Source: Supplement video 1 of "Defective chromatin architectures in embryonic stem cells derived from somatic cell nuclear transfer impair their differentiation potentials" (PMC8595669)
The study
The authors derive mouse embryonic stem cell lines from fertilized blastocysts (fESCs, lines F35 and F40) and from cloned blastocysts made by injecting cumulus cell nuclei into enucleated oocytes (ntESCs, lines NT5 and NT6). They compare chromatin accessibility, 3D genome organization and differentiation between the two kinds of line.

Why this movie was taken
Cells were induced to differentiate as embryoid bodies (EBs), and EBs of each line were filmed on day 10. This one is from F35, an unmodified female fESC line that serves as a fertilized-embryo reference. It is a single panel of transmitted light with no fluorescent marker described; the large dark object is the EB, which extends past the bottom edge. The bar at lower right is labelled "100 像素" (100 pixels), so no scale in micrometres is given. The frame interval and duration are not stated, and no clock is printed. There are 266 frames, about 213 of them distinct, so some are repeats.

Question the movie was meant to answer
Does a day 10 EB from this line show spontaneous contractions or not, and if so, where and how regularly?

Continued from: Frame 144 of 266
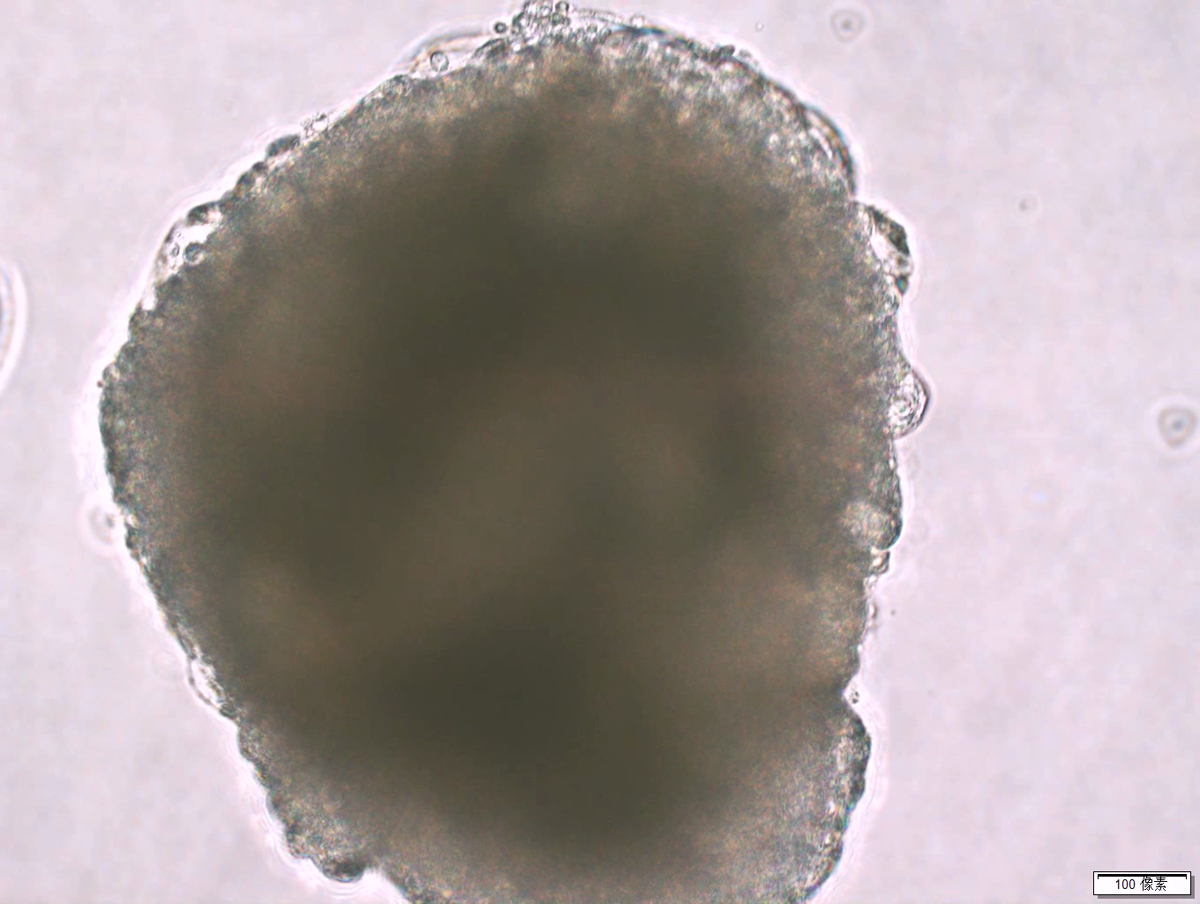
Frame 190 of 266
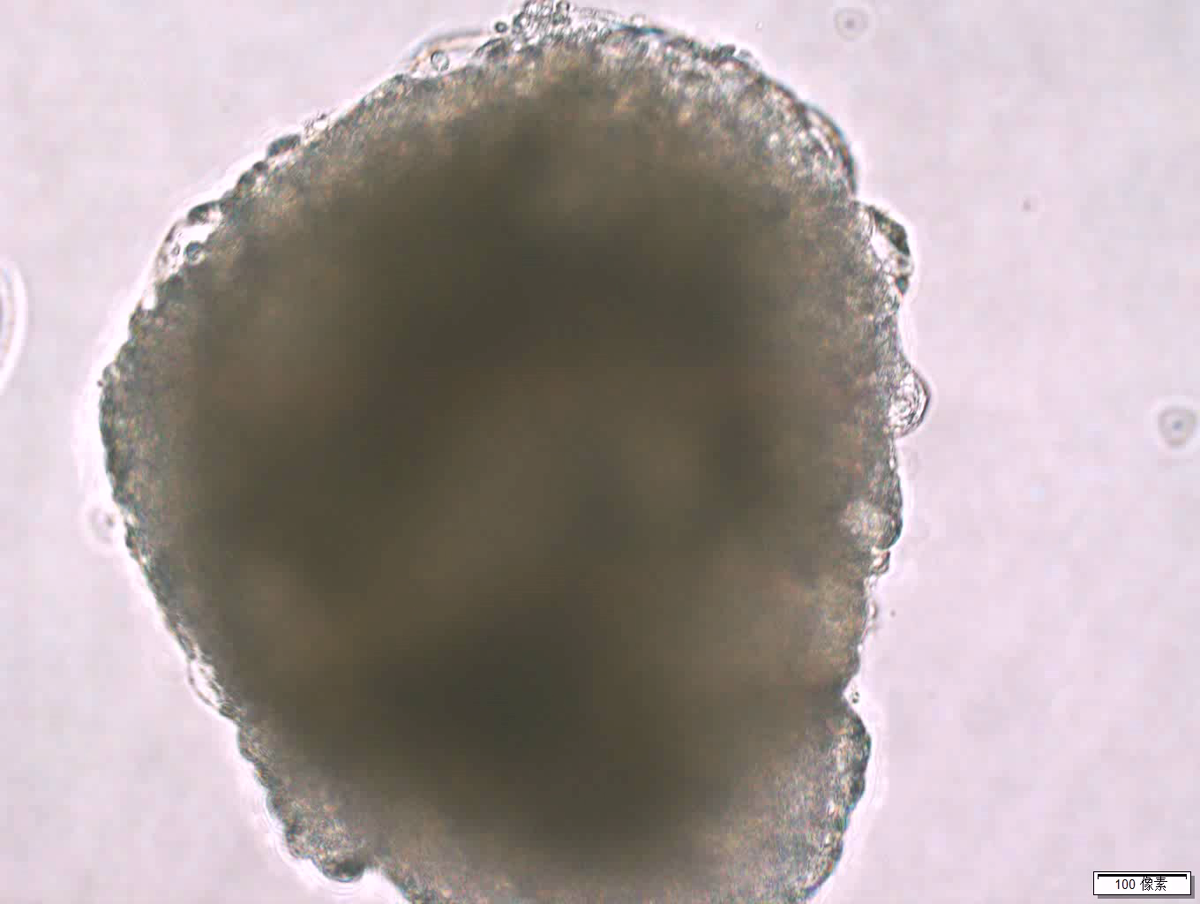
The embryoid body continues its regular contractions, seven more since frame 144, and this frame falls near the start of another inward stroke. The pull is still strongest at the top of the aggregate and along the upper part of the vesicle-bearing flank, and the lower opposite flank is still drawn in against the general direction of movement. The pattern has stayed the same from beat to beat, which argues for a fixed contracting patch and not for one that wanders.

Loose specks near the upper surface drift slowly and also sway a little with each beat. The contracting tissue evidently stirs the fluid next to it, while the distant speck does not follow. This makes vibration of the whole dish an unlikely cause of the rhythm.

The vesicles travel with the flank and hold their size, so their epithelial junctions are probably sealed. The smoother, blockier core is image compression.

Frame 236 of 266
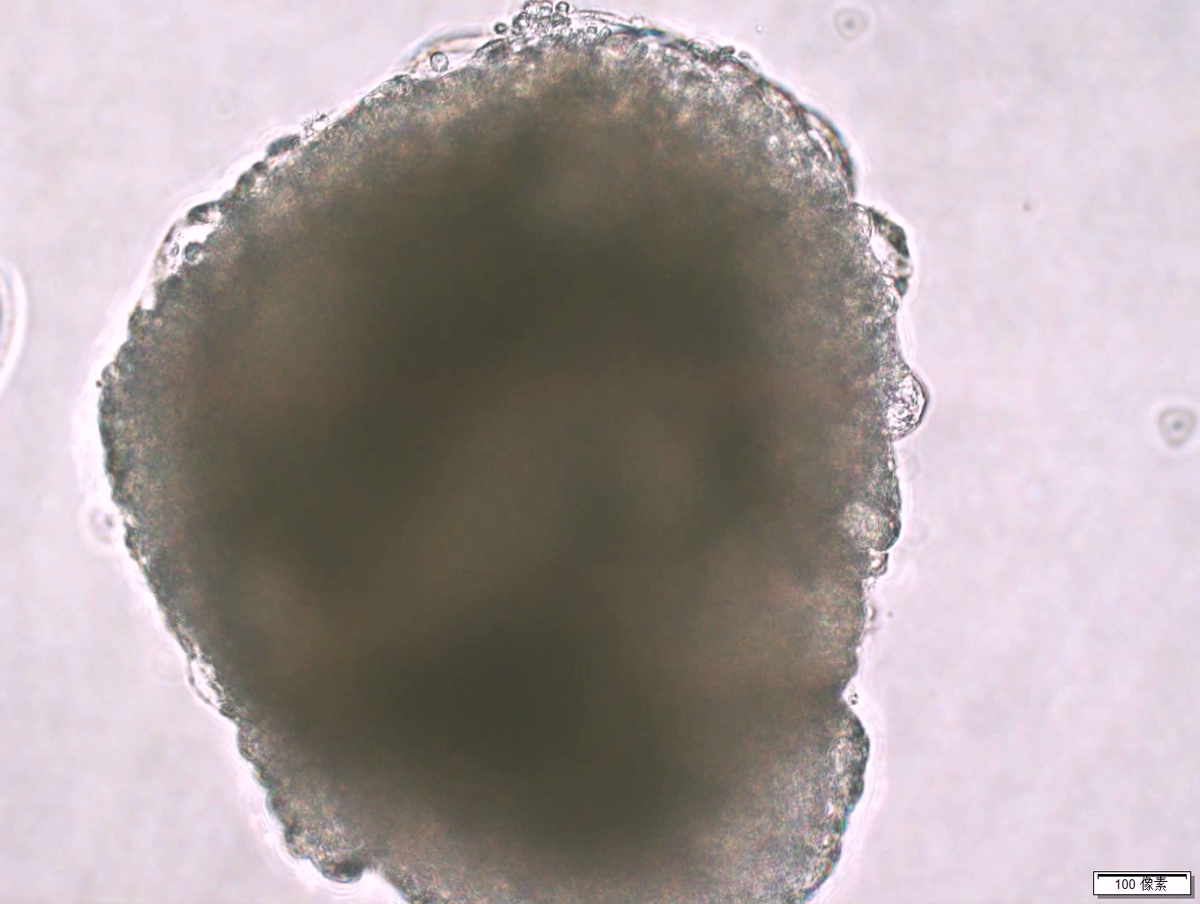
The embryoid body adds about seven beats since frame 190, and this frame shows it just after a peak. The vesicle-bearing flank is therefore still held inward, and the lower opposite flank has recoiled further than it has. That difference keeps the order seen at the start of each stroke: the opposite lower flank leads both into contraction and out of it, as expected if it lies closer to the active muscle.

The interval remains about seven frames and the stroke has not shrunk, so there is no sign of fatigue, arrest or loss of coupling. Another contraction is caught weakly next to repeated frames, where its peak was probably not recorded.

The outer epithelium keeps the same folds, notch and vesicles, and the rounded cells on top remain attached. The crisper cell texture is compression clearing, not a change in tension. Each pull is fully undone by recoil, so the beating leaves no appreciable lasting deformation.

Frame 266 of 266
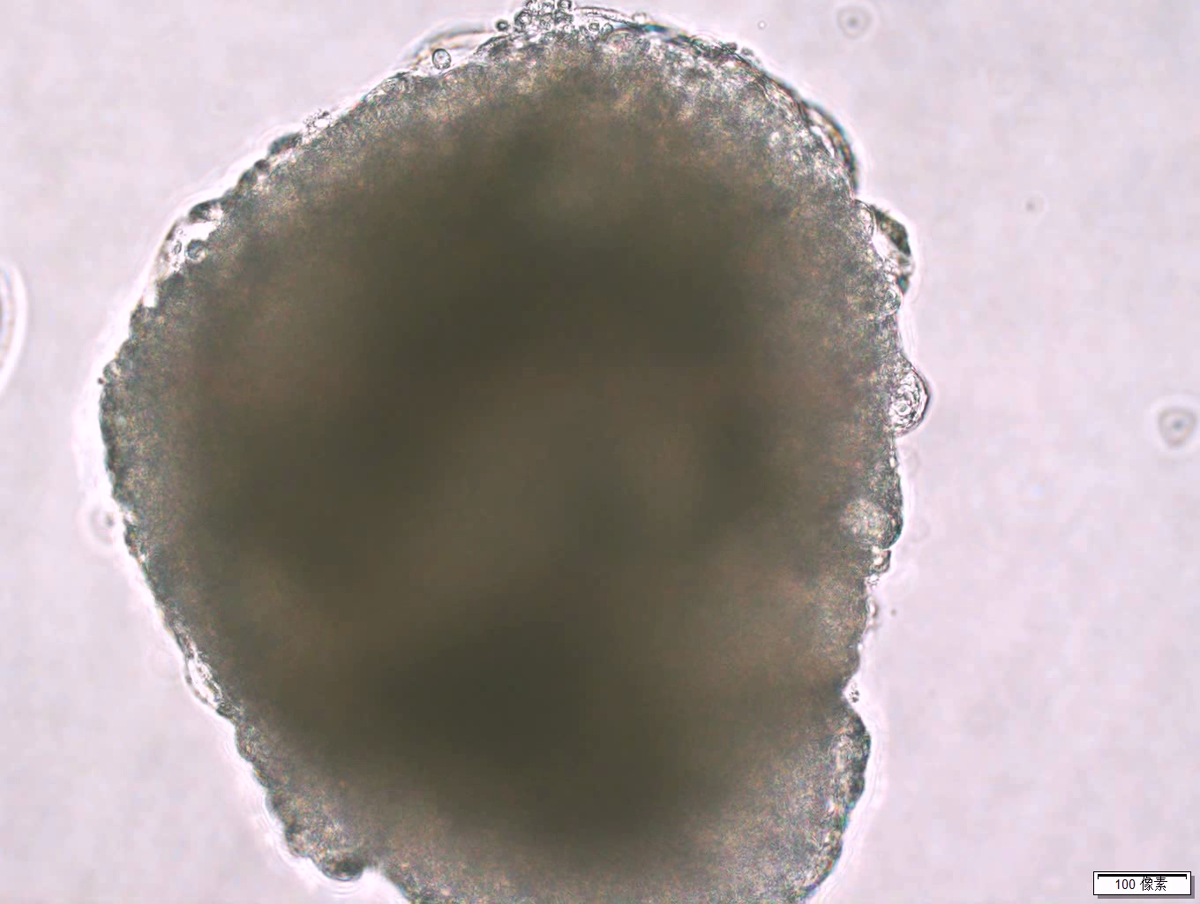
The embryoid body ends the movie still beating, and this last frame catches it relaxed between contractions. Four more strokes have occurred since frame 236, at the same interval of about seven frames. The vesicle-bearing flank and the rounded cells on top therefore sit further outward than they did at frame 236, when they were still recoiling from a peak. Specks near the surface sit outward as well because the moving tissue sways the fluid beside it.

The relaxed tissue has returned almost exactly to the shape it had near the beginning, and the vesicles keep their shape and size, so the repeated pull was absorbed elastically. The patch has kept a steady rhythm with little change in strength.

This EB therefore shows spontaneous, regular contraction. The muscle itself is not visible, but the opposite lower flank leads each stroke and is locally drawn in, which makes that side of the aggregate, or the tissue just beneath it, the best candidate. One EB cannot define the line's cardiac potential.

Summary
The embryoid body contains a rhythmically contracting patch and beats throughout the movie. Filming begins during a relaxation. The first complete stroke starts at frame 6 and peaks at frame 7, and about 38 beats follow one another at roughly 7-frame intervals to the end. In each, the rim is pulled inward within about two frames and recoils over three or four. The largest shift, at the top and the upper part of the vesicle-bearing flank, is only about 0.7% of the aggregate's width. Spontaneously firing immature cardiomyocytes are the likely motor: calcium rises shorten their actin-myosin, gap junctions probably synchronise them, and adhesions and matrix carry the pull to the rim.

The whole visible rim takes part, but not as a rigid body. The top and vesicle-bearing flank move toward the lower part of the aggregate, while the lower opposite flank is drawn in toward the core and leads each stroke. Tissue structure hardly changes: vesicles, notch and clinging cells persist, and the relaxed shape is regained after every beat.

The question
Answered yes for whether it beats. This day 10 EB contracts spontaneously and close to regularly, about every 6.9 frames, with most intervals between 6 and 8 frames and no pause, missed beat or loss of strength that can be told apart from missed sampling. Repeated frames hide a few peaks, so some apparently weak beats are probably sampling effects. Without a frame interval I cannot give beats per minute.

Stage vibration does not explain the rhythm, because a distant speck stays still and the two flanks move in different directions. A comparable EB of the same line with Msc overexpressed showed no such movement when measured in the same way. Where the muscle sits is only partly answered. The lower flank opposite the vesicles is the best candidate, but a patch in the dark core or outside the view is not excluded.

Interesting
1. *Sustained rhythm.* The cycle continues without failure, which could mean that one dominant pacemaker entrains the patch. I am confident of the regularity and unsure of its source. Calcium imaging with timed frames, followed by blockers of the If current, ryanodine receptors or gap junctions, would test it.

2. *One side leads.* The lower opposite flank reached its half-way point first in all 29 upstrokes that could be timed, by about a quarter of a frame. The muscle may lie nearer to that side, or soft tissue may delay the pull across the aggregate. Confidence in the order is high, and in the cause low. Faster filming with a calcium dye, followed by troponin T staining, would separate electrical spread from mechanical delay.

3. *Stable vesicles on moving tissue.* The flank vesicles ride with each stroke and neither collapse nor visibly fill, so a sealed epithelium may tolerate repeated strain. Their identity is unknown: cystic EBs are often said to contain yolk-sac endoderm, but one study found that they more closely resemble embryonic endoderm such as fetal liver (PMC4454777). Staining for SOX17, AFP and ZO-1, plus a dye-leak assay, would test wall identity and sealing.

